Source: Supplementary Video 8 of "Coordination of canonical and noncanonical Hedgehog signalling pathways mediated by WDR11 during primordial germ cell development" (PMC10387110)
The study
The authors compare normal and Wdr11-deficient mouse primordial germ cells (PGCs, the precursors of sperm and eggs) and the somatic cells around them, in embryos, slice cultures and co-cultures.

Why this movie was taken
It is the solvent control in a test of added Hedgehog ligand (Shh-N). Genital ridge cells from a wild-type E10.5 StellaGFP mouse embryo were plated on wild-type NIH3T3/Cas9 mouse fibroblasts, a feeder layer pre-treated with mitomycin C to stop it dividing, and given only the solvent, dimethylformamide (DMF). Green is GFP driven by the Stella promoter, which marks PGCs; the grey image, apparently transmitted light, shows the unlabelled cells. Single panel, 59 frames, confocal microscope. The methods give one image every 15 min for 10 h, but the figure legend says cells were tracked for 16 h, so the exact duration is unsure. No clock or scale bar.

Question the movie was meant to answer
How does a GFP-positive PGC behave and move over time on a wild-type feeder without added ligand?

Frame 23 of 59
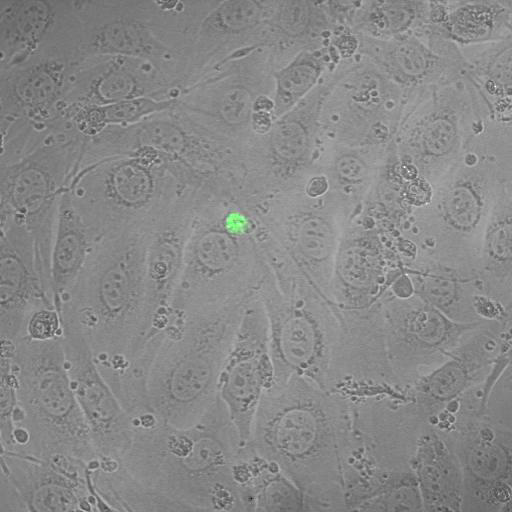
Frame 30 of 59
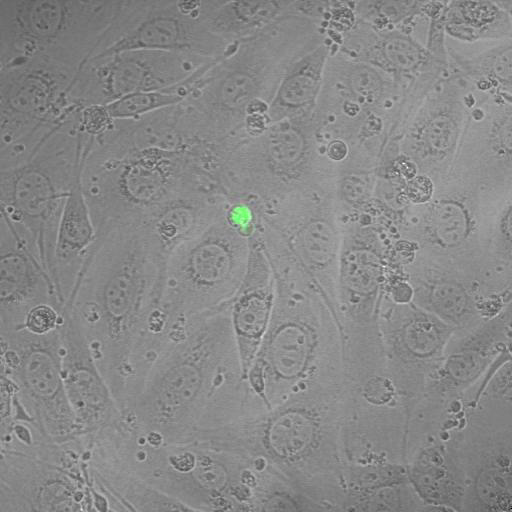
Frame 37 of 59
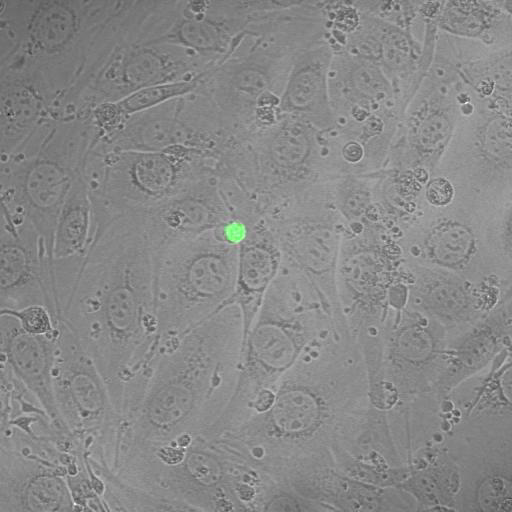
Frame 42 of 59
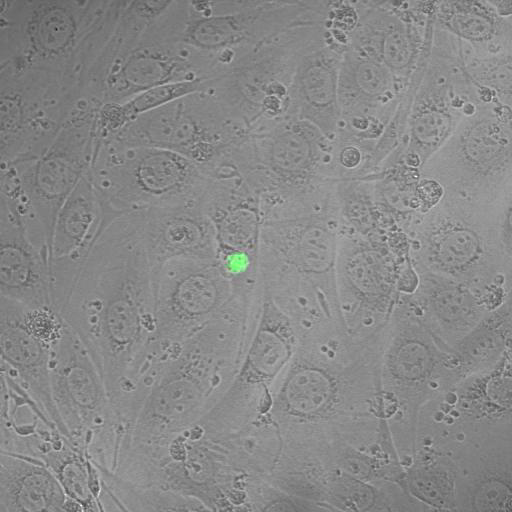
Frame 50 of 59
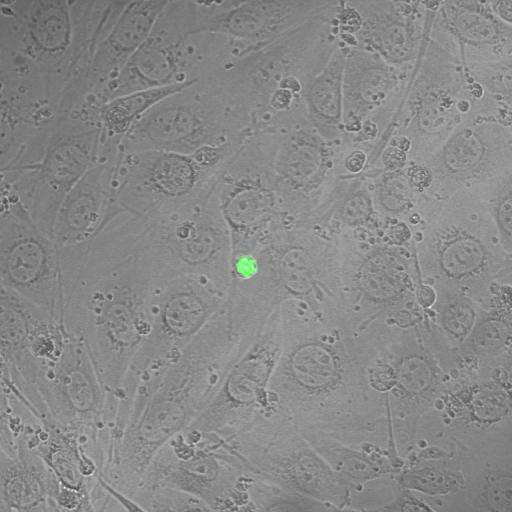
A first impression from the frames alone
The germ cell's run and sideways return trace one half-circle around a passing feeder nucleus. The notes treat the two-diameter run and the later reversal as separate polarity bursts. Relative to the elongated feeder's nucleus they look like one manoeuvre. The germ cell is ahead of the nucleus at frame 35, at its front flank by 37, beside it at 39-40, just behind it at 42 and farther behind at 44. It passes close to the nuclear edge without clearly overlapping it. By the notes' count, all three one-diameter intervals of the movie fall within this passage. The fastest steps may therefore be triggered by the encounter rather than arise spontaneously. Guesses: the thick nuclear region pushes the cell aside, the cell follows the perinuclear edge, or flow on the feeder's upper surface carries it round. Against a strict barrier, the cell overlapped another feeder's nucleus around frame 18.

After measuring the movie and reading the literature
Germ cell dodges round a moving feeder cell
In one encounter, a mouse germ cell made its three fastest hops of the movie while a fibroblast crawled up to it, passed down one side of the fibroblast's nucleus and ended behind it; closeness to a nucleus usually brought no such hop and another germ cell hopped without a visible passer-by, so it is not shown that the encounter caused the hops.

The trigger claim cannot be established here: there is one pass, one germ cell, one image plane, and no readable second pass in five other movies. The one test I could run on the cause was not significant. Of 20 intervals in which the germ cell lay within 45 px of a tracked feeder nucleus, 18 had no burst; steps were slightly larger than when it was farther away (medians 5.5 and 3.6 px, p = 0.055), and the first burst began beyond that distance.

The geometry the first reader saw does stand. The germ cell usually moves about a fifth of its diameter per frame, yet 3 of 58 steps are about one full diameter (36-37, 37-38, 41-42), and all 3 fall while one elongated feeder crawls past. Seen from that feeder's nucleus, the germ cell goes from ahead, down the left side, to behind: a 176 degree turn. Had it stayed still, its bearing would have turned the other way and the nucleus would have come to lie with it by frame 42. Instead the two nearly exchange places (positions). Drift is negligible.

It is not a smooth orbit. Distance falls from 60 to 29 px and rises to 56, in two bursts with a pause between two feeder nuclei. The first burst starts more than a cell diameter from the nuclear edge and heads towards it, with a rounded bulge on the side it moves to, so the nucleus did not push it off. The second goes sideways into space the nucleus has just left, in the interval of the nucleus's largest step: crawling or dragging, untested.

Similar hops occur elsewhere. Among 9 germ cells in five other movies, 1 (Movie 4) makes steps over two diameters with no passer-by visible; the other 8 make none, so such hops are rare. A round unlabelled cell in this field makes 5 hops of about 20-30 px beside nearly still nuclei. I favour intermittent hopping steered by the feeder surface (55%) over a triggered hop (22%) or carriage (15%).

The paper plots only accumulated distance (Fig. 8); its text passages and supplementary legends that I read do not mention such passes. Nearest is PMC4800500: T cells skirt endothelial nuclei. What is left as new is a single germ cell changing places with a moving fibroblast. In this cell, 28% of the path fell in that pass; whether feeder movement contributes to measured motility in general is untested.

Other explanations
1. Encounter-triggered hop, about 22%. For: 3 of 3 of this cell's fastest steps fall in one pass; the feeder's left edge line reaches the PGC at 36-37; weak, non-significant tendency to faster steps near nuclei. Against: n = 1; 18 of 20 close intervals have no burst; the feeder's front seems to extend towards the PGC at 24-30 without a step above 12 px; large steps in Movie 4 with no pass seen.
2. Passive carriage by rearward flow or the retracting tail, about 15%. For: the first run is opposite to feeder advance; the 41-42 sideways hop coincides with the nucleus's largest step (15 px), PGC touching perinuclear granules. Against: the first run leaves the feeder's left edge onto a neighbour. No bead or debris test was possible.
3. Loose attachment and jostling, about 5%. A round unlabelled cell in the same field hops about 20-30 px in 5 intervals (21-22, 33-34, 34-35, 37-38, 38-39), positions checked by eye, beside feeder nuclei that barely move. So fast displacement is not special to the PGC or to this pass. It moves 18 and 20 px at 36-38, in other directions, and 1 px at 41-42, so no shared medium flow or stage jump. Cell type unknown, so it is an imperfect control.
4. Direct pushing by the nucleus, about 2%: excluded for the first burst by gap and direction; possible but untested at 39-41.
5. Registration, focus or splice artefact: under 1%.

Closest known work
Nearest, opened: PMC4800500. T cells crawling on endothelial layers mostly avoid crossing endothelial nuclei; avoidance falls when lamin A is knocked down; earlier Cdc42 work is cited. Same: a small motile cell skirting the nucleus of a cell of the layer it sits on. Left as new: a mouse germ cell, a fibroblast that itself moves, and the near exchange of places, seen once; and the same PGC overlapped another nucleus, so strict avoidance does not hold.
PMC12998503 (opened): mouse PGCs are rounded with long actin-rich protrusions and meet rising confinement; no such pass in the passages read.
PMC7181751 (opened): same group's PGC random-motility assay on NIH3T3 feeders; no feeder-nucleus analysis in the passages read.
Abstract only: PMC8167051 (neutrophils go round endothelial focal adhesions); PMC10110502 (zebrafish PGC protrusions depend on neighbour tension); PMC8043254 (retrograde dorsal actin flow in fibroblasts).

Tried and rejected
Drift or splice (rejected). Half-circle as the trivial result of a nucleus passing a still cell (rejected, wrong sense and overlap). Nuclear pushing for the first burst (rejected: gap and direction). Steps versus nuclear distance (not significant; only two feeder nuclei tracked, so nearest-nucleus distance is approximate). Companion cell: a check's tracker switched to debris and is discarded; checks agree for 33-45, but a check's circle fit is wrong at frames 20, 24-26 and 50, which are not used. Low-range green view for a GFP-dim bulge: blocky compression, so the bulge was judged in grey only. Cross-movie step sizes were converted to cell diameters because magnification differs. Largest step in Movie 9 (16.3 px, frames 1-2) was beside debris clumps, no nuclear pass.

